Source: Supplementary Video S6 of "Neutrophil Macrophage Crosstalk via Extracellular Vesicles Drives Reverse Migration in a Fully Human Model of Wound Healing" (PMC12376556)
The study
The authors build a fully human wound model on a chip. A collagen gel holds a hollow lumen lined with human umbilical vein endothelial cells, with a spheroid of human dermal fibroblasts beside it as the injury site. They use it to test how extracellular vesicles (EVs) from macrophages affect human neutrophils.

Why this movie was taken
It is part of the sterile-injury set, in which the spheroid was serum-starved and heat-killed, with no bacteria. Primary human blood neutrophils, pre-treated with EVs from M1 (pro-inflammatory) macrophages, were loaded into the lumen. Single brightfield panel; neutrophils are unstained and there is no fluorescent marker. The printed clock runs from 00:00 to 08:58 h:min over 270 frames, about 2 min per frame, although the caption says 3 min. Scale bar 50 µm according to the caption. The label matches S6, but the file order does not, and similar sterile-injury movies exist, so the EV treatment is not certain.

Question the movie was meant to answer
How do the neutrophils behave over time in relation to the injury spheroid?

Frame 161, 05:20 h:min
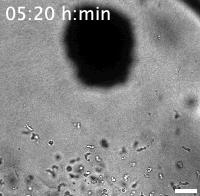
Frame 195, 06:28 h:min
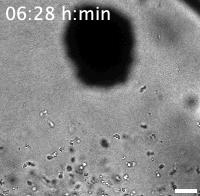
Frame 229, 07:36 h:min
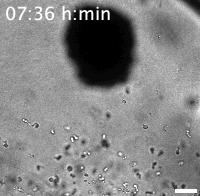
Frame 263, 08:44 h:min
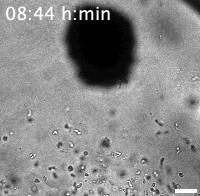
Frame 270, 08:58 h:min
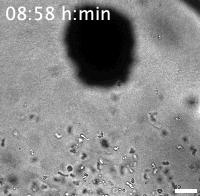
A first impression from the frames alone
Neutrophils advance in file and two reach the same small part of the spheroid along nearly one path. Seen: three polarised cells gather at about 06:54–07:10. One then leads to the border by about 07:48, and a second covers much the same ground to the same spot by about 07:58. The third stalls short. Elsewhere cells mostly turn back, so two convergent, persistent runs stand out. The earlier lone leader (06:24–06:28) also came in on this side, so two of the best approaches share a sector. Inference: the follower may use a collagen tunnel or trail left by the leader, a leader-derived signal such as leukotriene B4, or a local leak of attractant from this part of the spheroid. One event cannot separate these from coincidence.

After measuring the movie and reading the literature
Two neutrophils reach one spheroid corner, following unproven
Two immune cells that had just met went one after the other to the same corner of an injury model, but their routes matched for only part of the way and apparently at different depths, so this single pair is no more than chance and a shared target could give.

Neutrophils that crawl toward a wound can recruit one another, so a second cell following the first to the same place would be worth knowing about. The first reader saw one such pair. What would decide the cause (depth stacks, collagen imaging, LTB4-receptor blockade, replicate spheroids) is not in these files, so the cause is untested.

The sequence is seen. Three polarised neutrophils arrive from different directions, touch or nearly touch between frames 203 and 211, and line up briefly. One touches the lower-right shoulder of the dead fibroblast spheroid at 07:46. A second reaches the border at 07:58. The third stalls.

"Nearly one path" goes too far. On the first leg the follower stays 15-20 µm to the side of the leader's route. It lies on that route for about twelve frames, most of them spent waiting, then leaves it by 11-21 µm. First contacts are 32 µm apart; they look like one spot because the leader later slides back along the border. Where the routes meet, the leader is a dark blur and the follower a sharp ring, although they looked alike at contact. That suggests different depths, against a shared tunnel (depth is inferred). The earlier lone cell turned back 41 µm from the edge.

Simulated cells using this movie's steps and a bias toward the spheroid overlap the leader's path (<5 µm) as much as the follower did in 7-12% of arrivals, and land as close in 15-27%. For a pair picked because it stood out, that is ordinary. Across all tracks, cells re-enter another cell's recent path slightly more than shifted controls (0.072 against 0.034-0.070). Three artificial followers double the value, so widespread following is ruled out; but the small excess is about what one true follower would add, so this pair is not. Headings near recent paths also agree weakly. S7 shows no excess, and its 11 arrivals spread over most of the vessel-facing arc.

The best account is a chance meeting that gave two cells a common start, then loosely directed runs to the near part of one target. A signal from the leader remains possible, but no cluster forms and the third cell does not come.

The passages and Figures 3, 4 and 7 do not report following. Figure 3C shows this spheroid in its M1-EV row but stops at 240 min. The nearest work opened describes pioneers and trailing cells and consecutive neutrophils usually taking different branches. Nothing new is established.

Side note: one border cell, apparently the leader, moves away in the last four frames, whereas the Video 1 legend says M1-EV cells stay or move within the site. Its identity after contact is uncertain.

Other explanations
1. Collagen tunnel or trail left by the leader (about 7%). For: 12 frames on the leader's path. Against: 15-20 µm offset on the first leg, departure at the end, different focus. Nematic alignment on older paths is 0.12±0.09 within 5.7 µm, but injected followers hardly moved that test, so it decides nothing. Collagen was not imaged.
2. Leader-derived attractant such as LTB4 (about 12%). It needs no shared path and tolerates an offset or depth difference; the weak same-direction tendency would fit. Against: the follower waits 11 frames, then 9; the third cell does not come; no cluster grows by f270. No blockade.
3. Local leak or preferred entry sector (about 12%). For: the only 2 contacts clearly seen in S6 are in this sector. Against: those 2 shared a start, and the earlier cell turned away 41 µm out. In S7, 11 tracks reaching the spheroid zone spread over most of the vessel-facing arc (10 from -151 to -22 degrees, 1 at 156). That is another spheroid and probably another EV treatment.
4. Tracking error or display artefact (about 4%). Drift ≤0.4 px and cells are resolved frame by frame, but identities may swap during contact at f204-208.

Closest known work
Nearest: PMC12140350 (opened, passages): pioneer neutrophils deform a liquid interface and trailing cells follow faster. Same: leader and follower neutrophils. Differs: imposed channel, real path opening, many cells; here the two move at about equal speed with offset paths.
PMC7220926 (opened, passages): consecutive neutrophils usually take alternate branches (about 72% in vivo, about 80% in vitro); its authors expect following near large microbial targets, not in sterile inflammation. Differs: channels and capillaries, not gel. It argues against following as the default.
PMC9038224 (opened, passages): review stating that neutrophils do not follow predetermined tissue paths and that LTB4 can make others follow pioneers. It covers the behaviour proposed.
PMC8298094 and PMC7372224 (not opened, abstract openings only): pioneer neutrophils and swarming at wounds; clusters form there, none here.
Left as new: nothing established; at most one untested pair in a new setting.

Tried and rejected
- Heading alignment with older tracks: no clear nematic effect; a weak same-direction tendency; injected followers hardly moved the result, so it is not used as evidence against following.
- The first re-visit test gave 0.11 vs 0.07 (0.05-0.09); it could include fragments of one cell. Restricting to coexisting tracks gave 0.072 vs 0.050 (0.034-0.070), still just above the range. At 10 µm: 0.159 vs 0.133 (0.103-0.171), inside the range.
- S7 annulus detections by angle include lingering cells, so distinct tracks were used for sectors.
- S7's shifted control may be affected by the spheroid mask, so only absence of an excess is claimed.
- Videos 1-3 of the main set were not found among the mp4 files opened, which are 3D renderings.

